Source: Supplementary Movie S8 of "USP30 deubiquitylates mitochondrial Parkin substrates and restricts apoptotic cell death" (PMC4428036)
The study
The authors use siRNA to deplete USP30, a deubiquitylase of the mitochondrial outer membrane, in cultured human cells, and test how the cells respond to mitochondrial stress and to drugs that mimic BH3-only proteins.

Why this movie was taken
It tests one such drug, ABT-737 (10 µM), in MCF7 breast cancer cells transfected with siRNA for 72 h beforehand. Three panels, labelled in the frames: NT1 (top left, non-targeting control siRNA), U30D1 (top right) and U30D3 (bottom left), two different USP30 siRNAs; the bottom right is empty. Grey is the transmitted-light image. Pink is DRAQ7, a dye that cannot cross an intact plasma membrane and marks dead cells. Blue is presumably Alexa Fluor 350-annexin V, an apoptosis marker (the paper's still figure shows it in green). Live imaging, 20x objective; the printed clock runs from 00:00 to 12:00 (hours:minutes) over 49 frames, about 15 min apart. No scale bar is visible.

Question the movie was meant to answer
How do the cells in each siRNA condition respond to ABT-737 over time, and do the three conditions differ?

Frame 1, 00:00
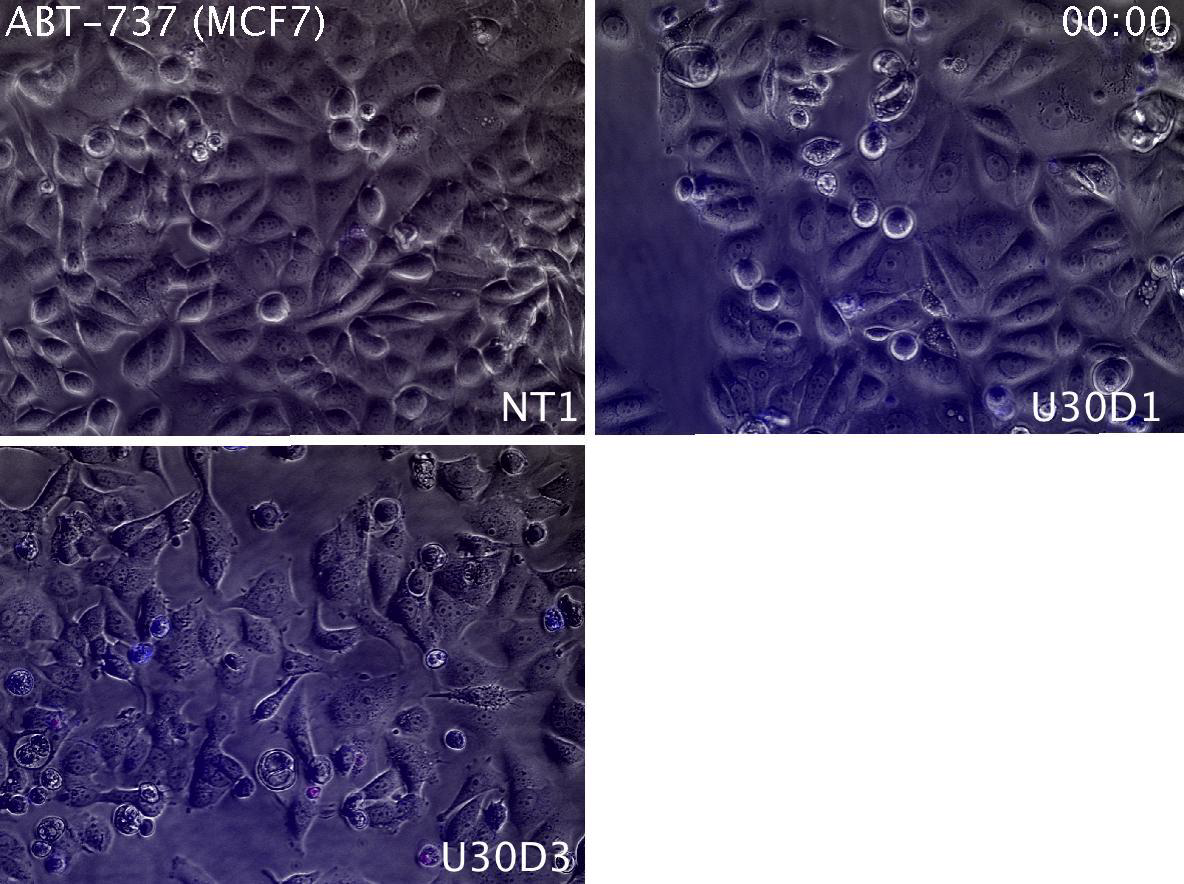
These MCF7 breast cancer cells live or die by a balance at the mitochondrial outer membrane. BCL-2, BCL-XL and BCL-W normally restrain BAX, BAK and the BH3-only proteins that activate them. ABT-737 fills the groove of those guardians but binds MCL-1 poorly, so cells sheltered by MCL-1 can survive it. If BAX and BAK do open the membrane, cytochrome c escapes and activates caspases; MCF7 cells are known to lack caspase-3, so execution would rely on others such as caspase-7. Annexin V would then bind phosphatidylserine exposed on the cell surface, and DRAQ7 would stain DNA once the plasma membrane fails. USP30 removes ubiquitin from outer-membrane proteins, so the experiment asks whether losing it lowers the threshold for death.

For now most cells in all three conditions are attached, spread and free of DRAQ7. NT1 cells form a nearly continuous layer with almost no annexin V labelling. U30D1 cells leave a bare area and include more rounded cells, some possibly mitotic. U30D3 cells are sparser, with several rounded, annexin V-positive cells and a few DRAQ7 spots. The diffuse annexin-channel haze is background. These differences probably predate any drug effect, reflecting knockdown, transfection stress or plating, so later death must be judged against each starting point.

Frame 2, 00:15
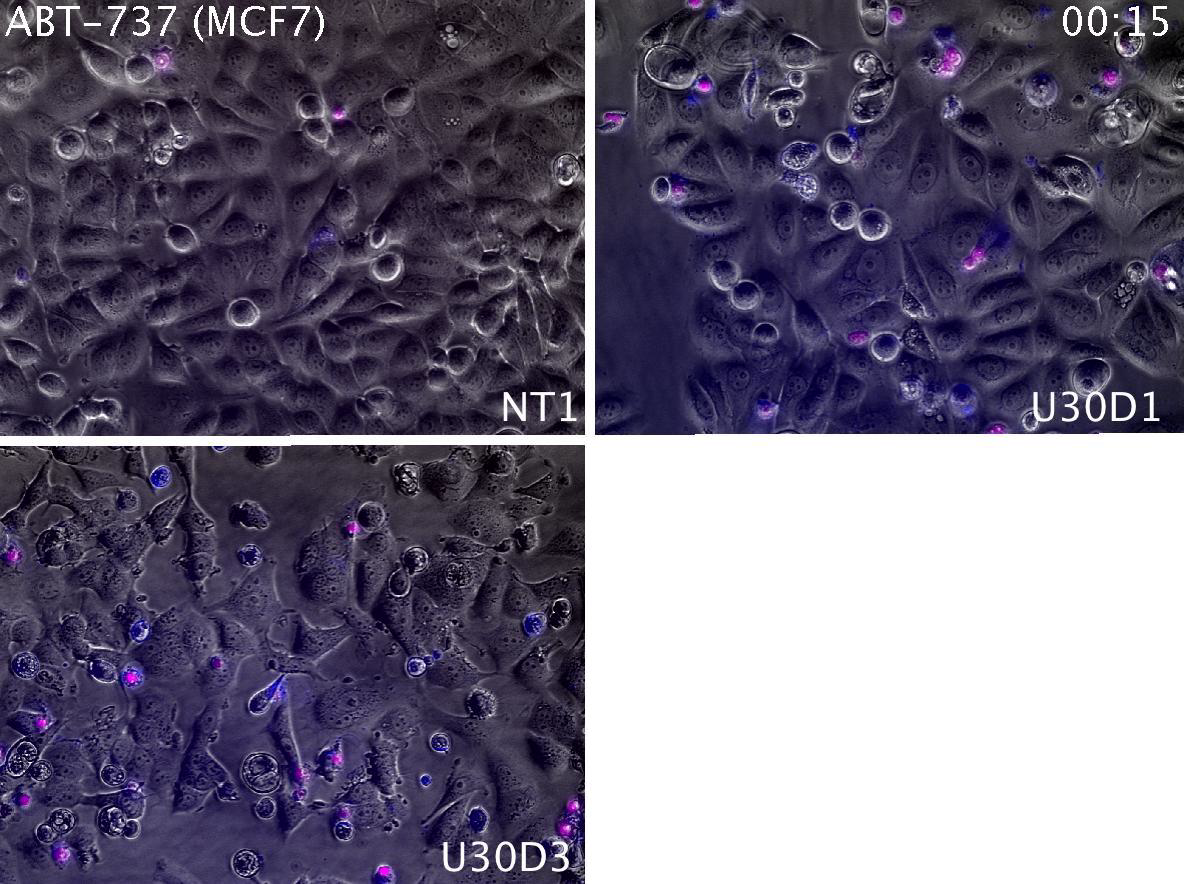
Corpses and dying cells now take up DRAQ7 in all three conditions, while nearly all spread cells still exclude it. NT1 has only about two clear spots. U30D1 has gone from none obvious to roughly ten, and U30D3 from a few faint ones to about a dozen, with more annexin V-labelled rounded cells.

Fifteen minutes is short for ABT-737 to carry healthy cells through BAX/BAK pore opening, caspase activation and membrane failure. More likely, dye is still reaching DNA in cells that were already damaged. In U30D1, a narrow, shrunken cell beside a rounded one was unstained at the start and is now DRAQ7-positive, whereas another stained clump lies over spread cells where no corpse was visible, so it probably drifted in. A focus change may also sharpen the spots. The first frame therefore probably undercounted the dead, making this a better baseline. Rounded pairs in U30D1 still exclude DRAQ7, so rounding alone does not mean death.

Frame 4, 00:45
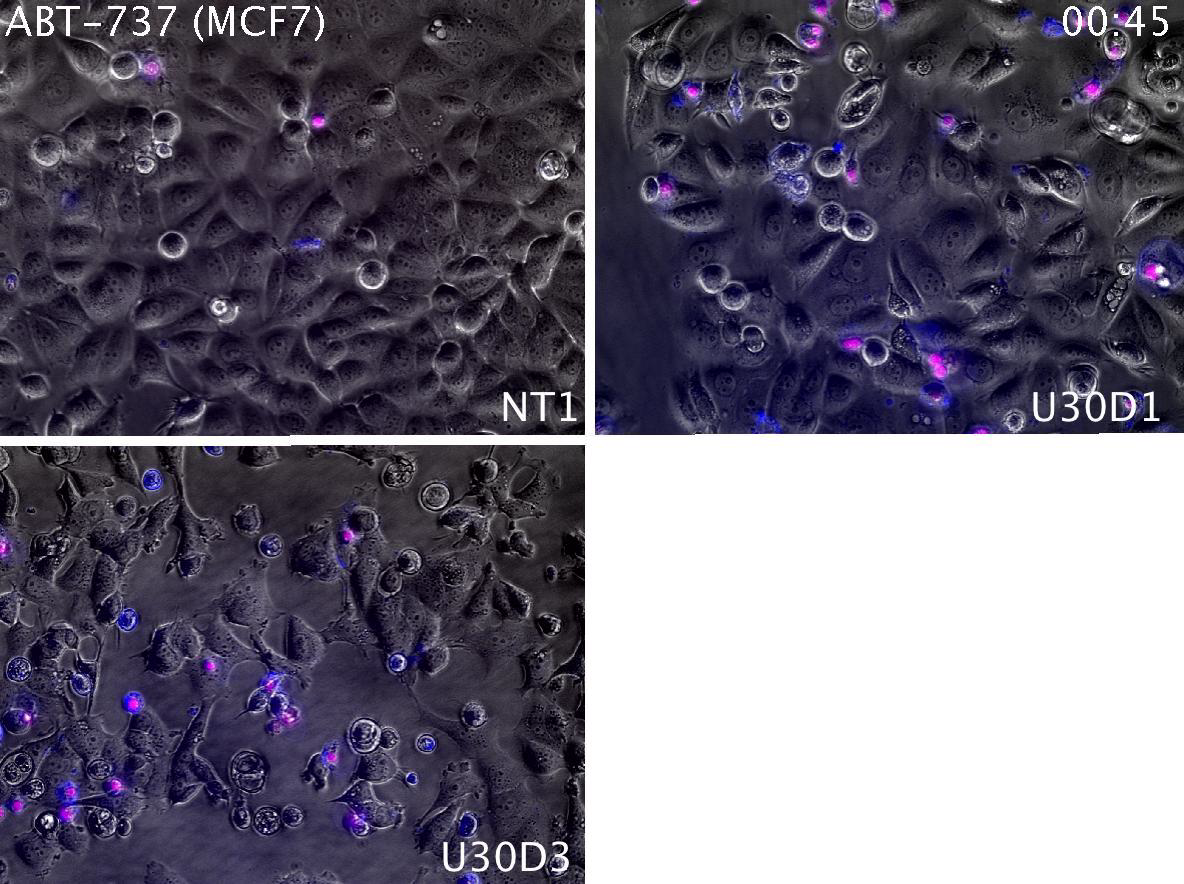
The first apoptotic contractions are beginning among attached USP30-depleted cells, although most still hold out, and cells already dying move further along. In U30D1, a few spread cells draw in from their neighbours over 00:30 to 00:45 and turn angular and granular without either label. Elsewhere, a shrunken, granular cell with annexin V but little DRAQ7 now stains clearly with DRAQ7, and an annexin V-labelled sphere begins to do so. This order, phosphatidylserine exposure before membrane failure, fits late apoptosis. Part of the U30D1 redistribution is transport: one DRAQ7-positive clump slides across intact spread cells, so spot counts measure loose corpses as well as new deaths.

In U30D3, a long, thin process beside an annexin V-labelled cell has collapsed into a compact cluster containing DRAQ7, and a bare gap has opened beside it as neighbours pull in. This could be early caspase-driven contraction or loss of already weak adhesion.

NT1 cells are not wholly spared. One spread cell at a small gap contracts within 15 minutes into a body with retraction fibres, much as the knockdown cells do. A smooth rounded cell also becomes small and lobed without DRAQ7, which could be division or blebbing. The two stained corpses there have not increased. With so few events, it is too early to attribute a difference to ABT-737.

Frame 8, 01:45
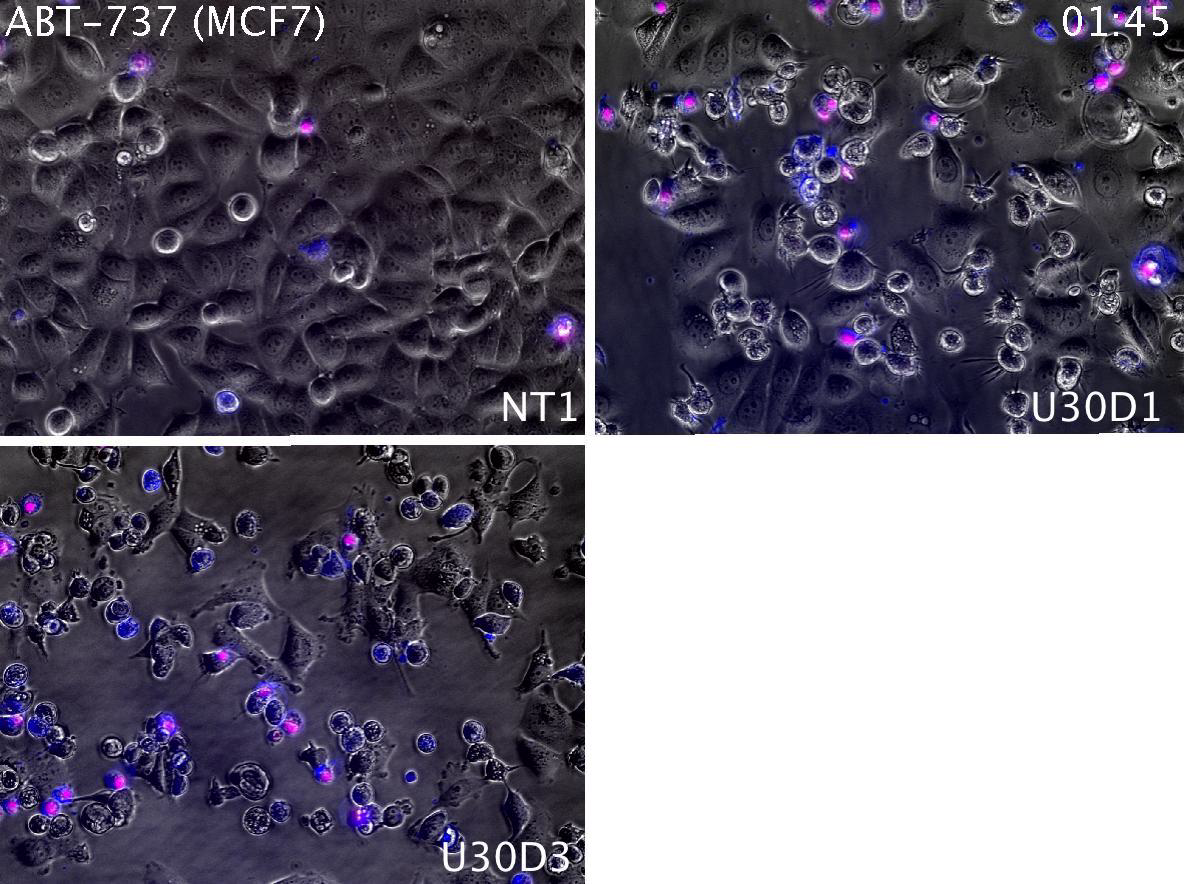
The USP30-depleted cells have just passed through their main wave of apoptotic contraction, most of it between 00:45 and 01:30, while the NT1 layer remains nearly continuous. In both U30D1 and U30D3, formerly spread cells contract one after another into shrunken, granular or grape-like bodies, some still tethered by thin retraction fibres. An individual cell collapses in about 15 to 30 minutes, but its neighbours start at different times. That fits an all-or-none BAX/BAK switch reached at a different moment in each cell, followed by caspase-driven actomyosin contraction and blebbing, though neither step is labelled here.

Most newly collapsed cells exclude DRAQ7, so their plasma membranes still hold. Annexin V is spreading over U30D3 cells but lags on many U30D1 cells. DRAQ7 alone therefore underestimates commitment to death.

The NT1 cell that contracted at 00:45 gains annexin V from about 01:00, so a control cell follows the same course, but it is a rare case. NT1's other new labels are mostly corpses drifting across the layer. Similar responses to two siRNAs make an off-target effect less likely, and probably mean USP30 loss sensitises cells to ABT-737. Without an untreated knockdown, pre-existing stress remains possible.

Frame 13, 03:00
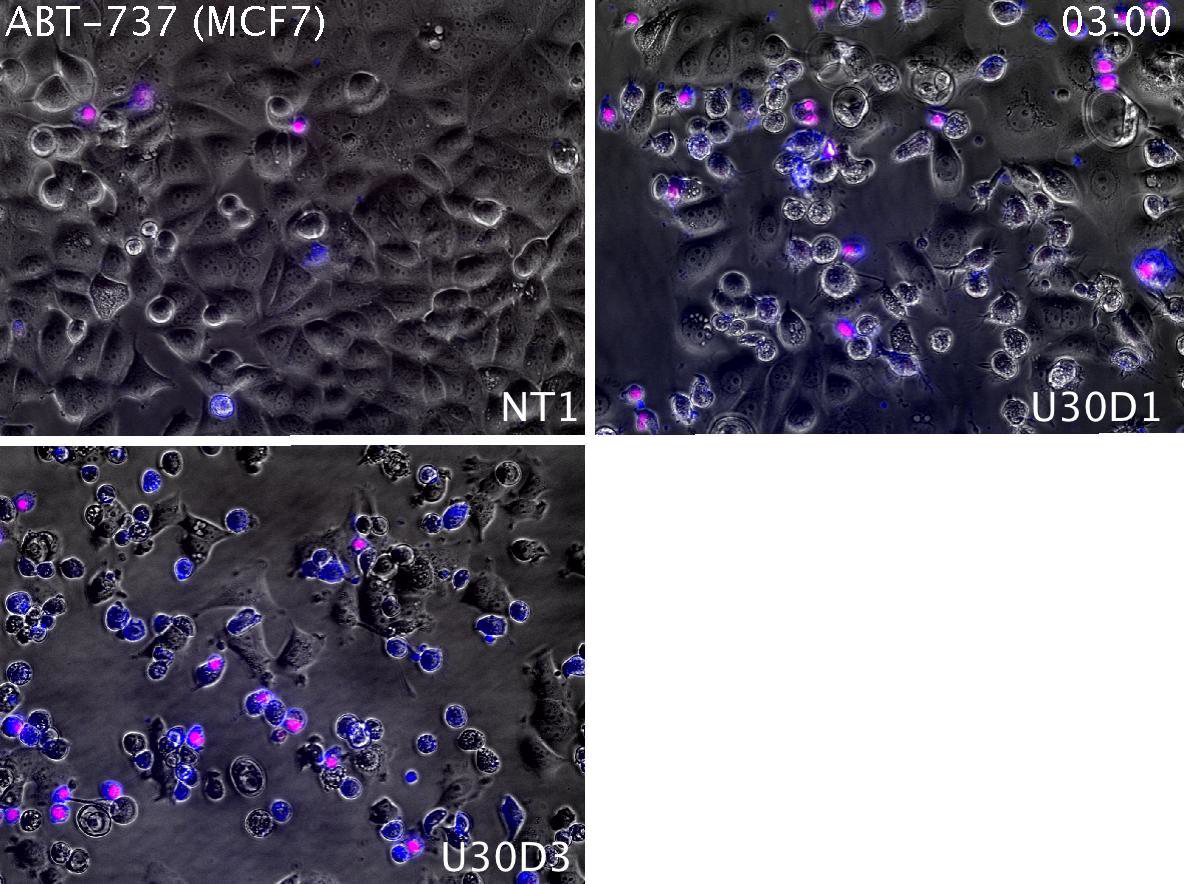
The USP30-depleted cells are moving from collapse into later apoptosis, while the plasma membranes of most dying cells still hold. In U30D3, spiky, contracted cells lose their tethers and become compact spheres, and most of these now bind annexin V. The same labelling is appearing, more weakly, on U30D1 clusters that were nearly unlabelled after contracting. Phosphatidylserine exposure thus trails contraction by roughly half an hour to an hour across U30D3, and by longer in U30D1, where one cell that had contracted by 01:15 is only now beginning to label. Caspases are probably activating scramblases slowly, and missing caspase-3 might contribute to the delay.

DRAQ7-positive cells barely increase, and a new pair in U30D1 first appears at the field edge, so it may have drifted in. This argues against rapid primary necrosis.

U30D1 retains islands of spread cells, perhaps with weaker knockdown or more MCL-1. U30D3 keeps fewer.

NT1 cells keep cycling in a nearly continuous layer. At least three smooth rounded cells become unlabelled doublets between 02:00 and 02:15, so their rounding was probably mitotic, and a labelled corpse disappears by drifting away.

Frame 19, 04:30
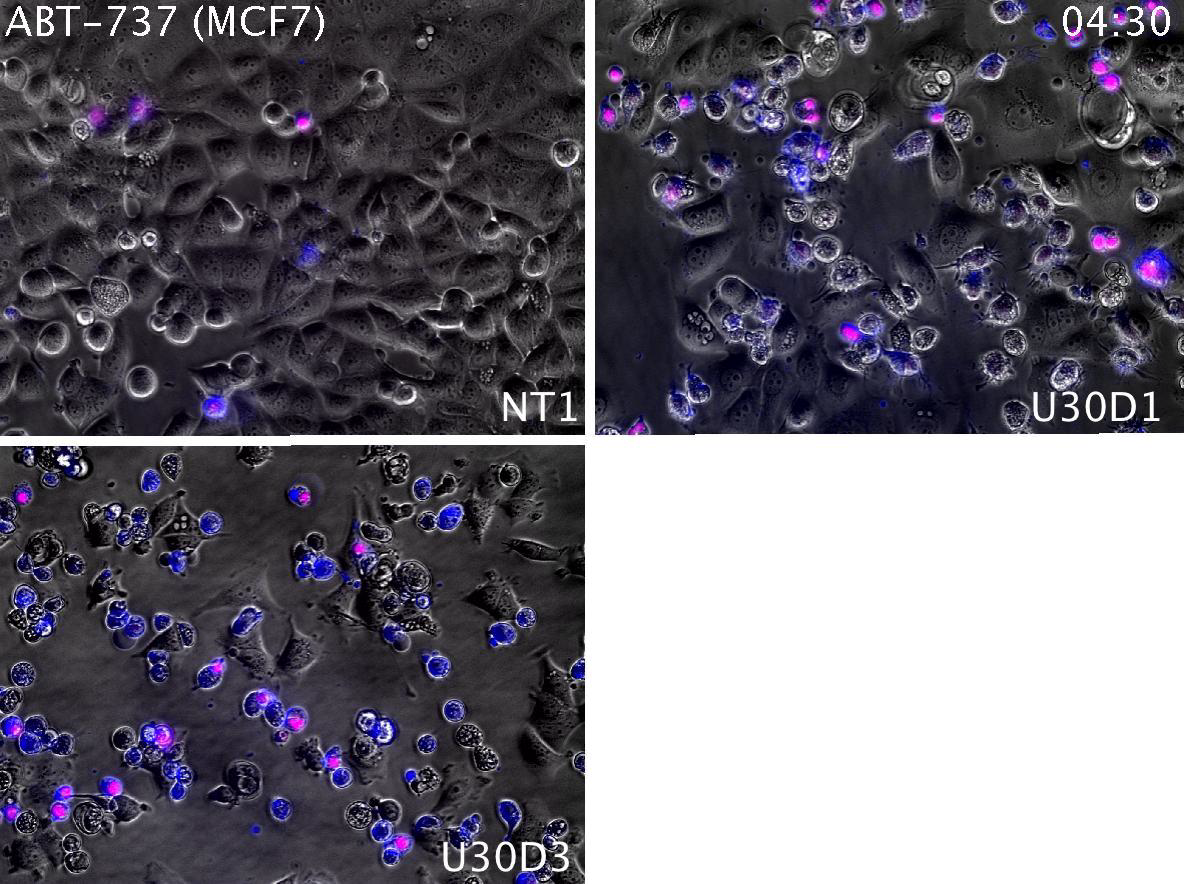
Slow progression through apoptosis now dominates, long after the burst of collapse. In U30D1 and U30D3 the most sensitive cells are probably already committed, so only scattered survivors contract. One spread U30D3 cell beside an annexin V-labelled cluster pulls in at about 03:30, leaving retraction fibres, and is compact within half an hour without taking up either label. Spread islands persist, especially in U30D1, suggesting a higher threshold for BAX/BAK activation, perhaps from residual USP30 or more MCL-1.

Membrane failure remains slow. Collapsed cells mostly exclude DRAQ7, and many in U30D1 keep their retraction fibres and only faint annexin V. The obvious newcomers are floating: a DRAQ7-positive pair drifts through U30D1, a large annexin V-labelled clump comes and goes, and a stained corpse moves into bare space in U30D3.

NT1 stays nearly continuous but is not immune. The cell that contracted at 00:45 now takes up DRAQ7, three and a half hours after contraction and well after annexin V, the expected late-apoptotic order. One granular, angular cell rounds into a bubbly body. Another smooth rounded cell splits into a doublet between 04:00 and 04:15, so some of the remaining smooth, unlabelled rounded cells are probably mitotic too.

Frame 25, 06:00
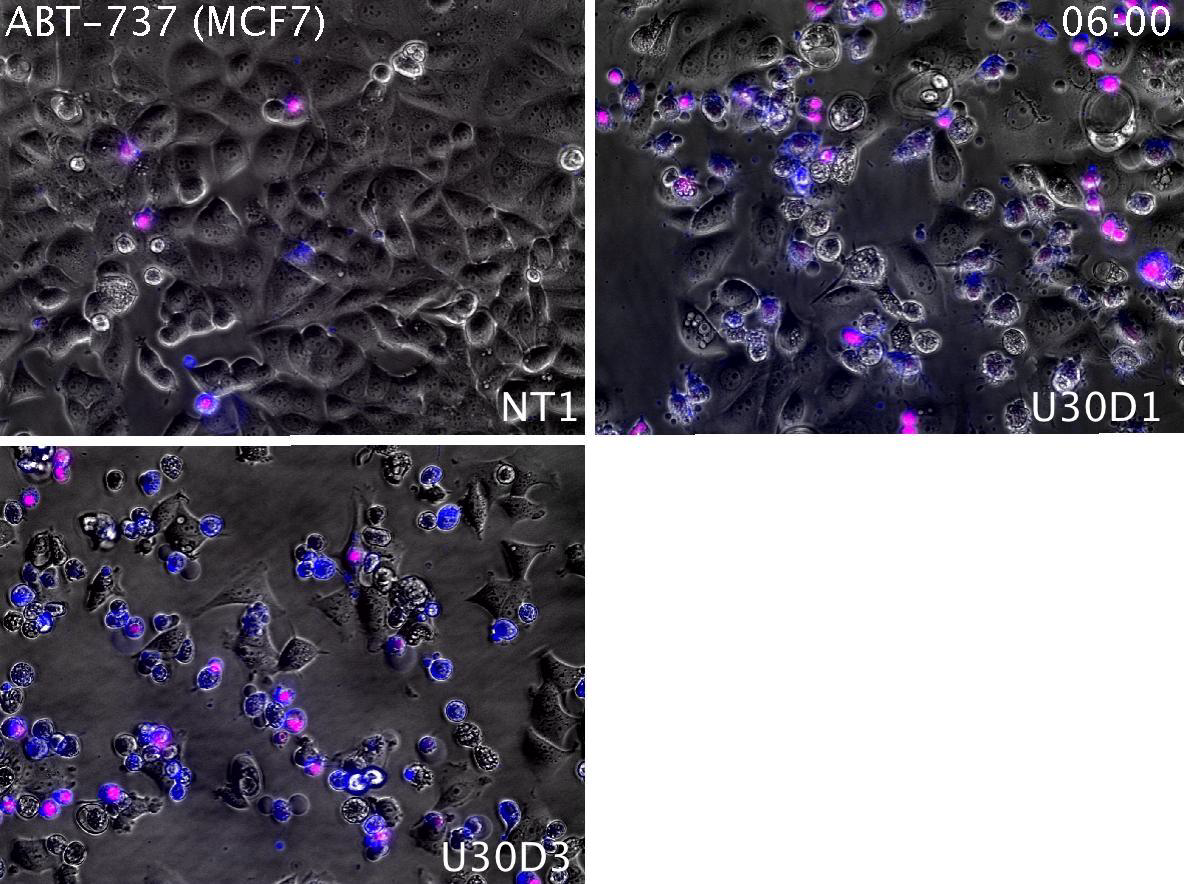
The USP30-depleted cells are beginning to pass from apoptosis into secondary necrosis, as uncleared dying cells lose membrane integrity. In U30D3, a few annexin V-positive spheres put out pale, ballooning blisters. At least one, previously without DRAQ7, now stains inside such a halo, which fits water entry through a failing membrane. In U30D1, annexin V strengthens on collapsed clusters and faint DRAQ7 appears within several. The brightest newcomers at the field edges probably drifted in. New collapse is sparse: one U30D3 cell among the central survivors becomes granular, while spread islands persist in both knockdowns.

NT1 cells are still cycling. The smooth, isolated sphere splits into two by 04:45, and the daughters flatten within about an hour. Nearby rounded cells also re-spread, so they were more likely mitotic than beginning to detach. But another NT1 cell dies in place: a spread cell holding refractile bodies in a round vacuole contracts sharply between 05:30 and 06:00 without label. Its contents may be an engulfed cell or debris. A stained corpse relocates across the layer and another passes through, so NT1 labels mix rare local deaths with debris. The drug at this dose thus leaves most control cells alive and at least some able to divide.

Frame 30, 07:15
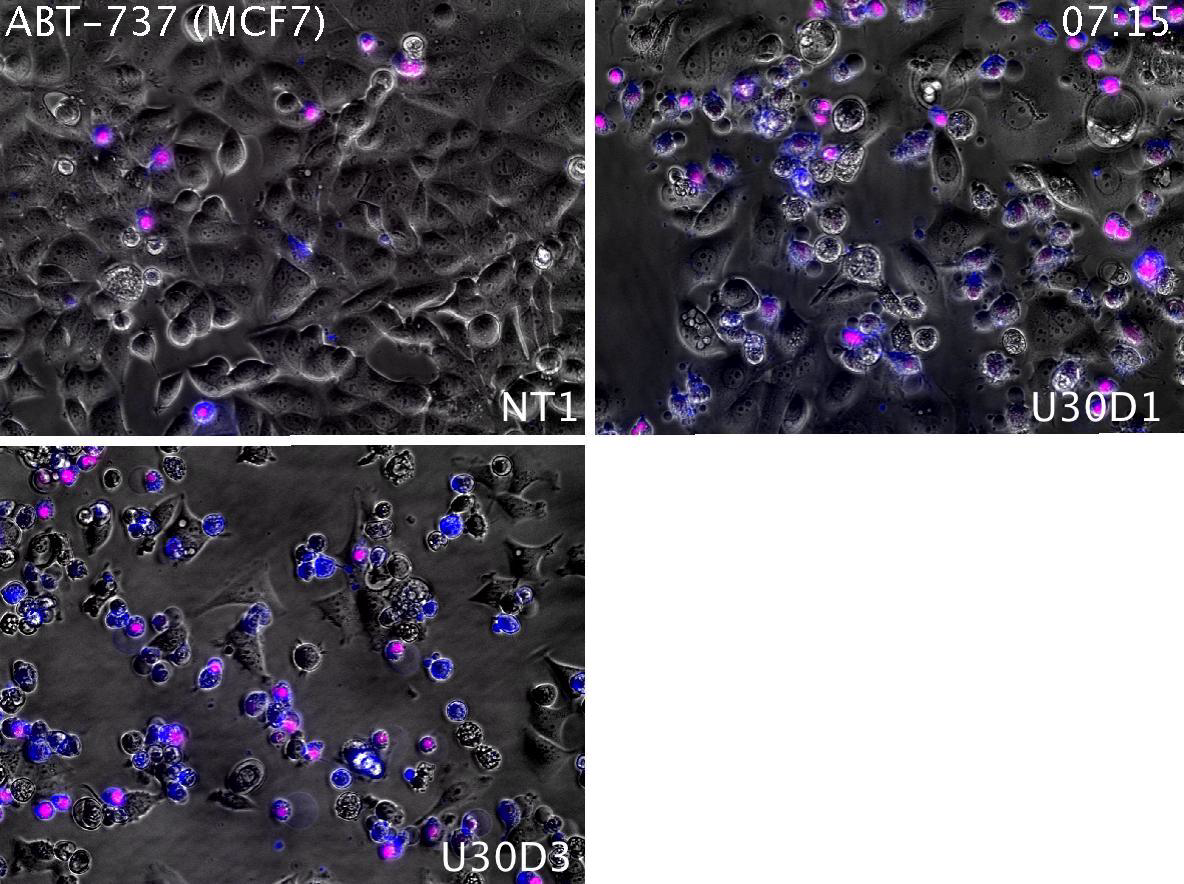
The USP30-depleted cells carry on along two tracks: cells that collapsed earlier lose membrane integrity, while a few late responders commit. In U30D3, an annexin V-positive sphere that already had a pale blister now stains with DRAQ7 inside an enlarged halo, and several other annexin V-labelled spheres also gain DRAQ7. This supports swelling and secondary necrosis hours after contraction, probably because no phagocytes clear the bodies. Meanwhile, an angular survivor near the centre rounds into a granular, unlabelled sphere within about half an hour, and spread cells at the far edge retract. Even late commitment is thus abrupt, as expected if remaining MCL-1 or USP30 mainly sets when the BAX/BAK switch trips.

U30D1 changes less. Its contracted clusters and spread islands persist, and some stained corpses drift away.

NT1 now completes a local death. The vacuolated cell that contracted by 06:00 shows annexin V by 06:45 and DRAQ7 by 07:00, so its membrane fails about an hour after contraction. A round body that separated from it, perhaps the former vacuole content, excludes both dyes. A second stained spot appears abruptly beside this pair at 07:15 and may be debris, and another is a corpse that floated in. The bubbly NT1 cell seen earlier still excludes both dyes. The layer remains nearly continuous.

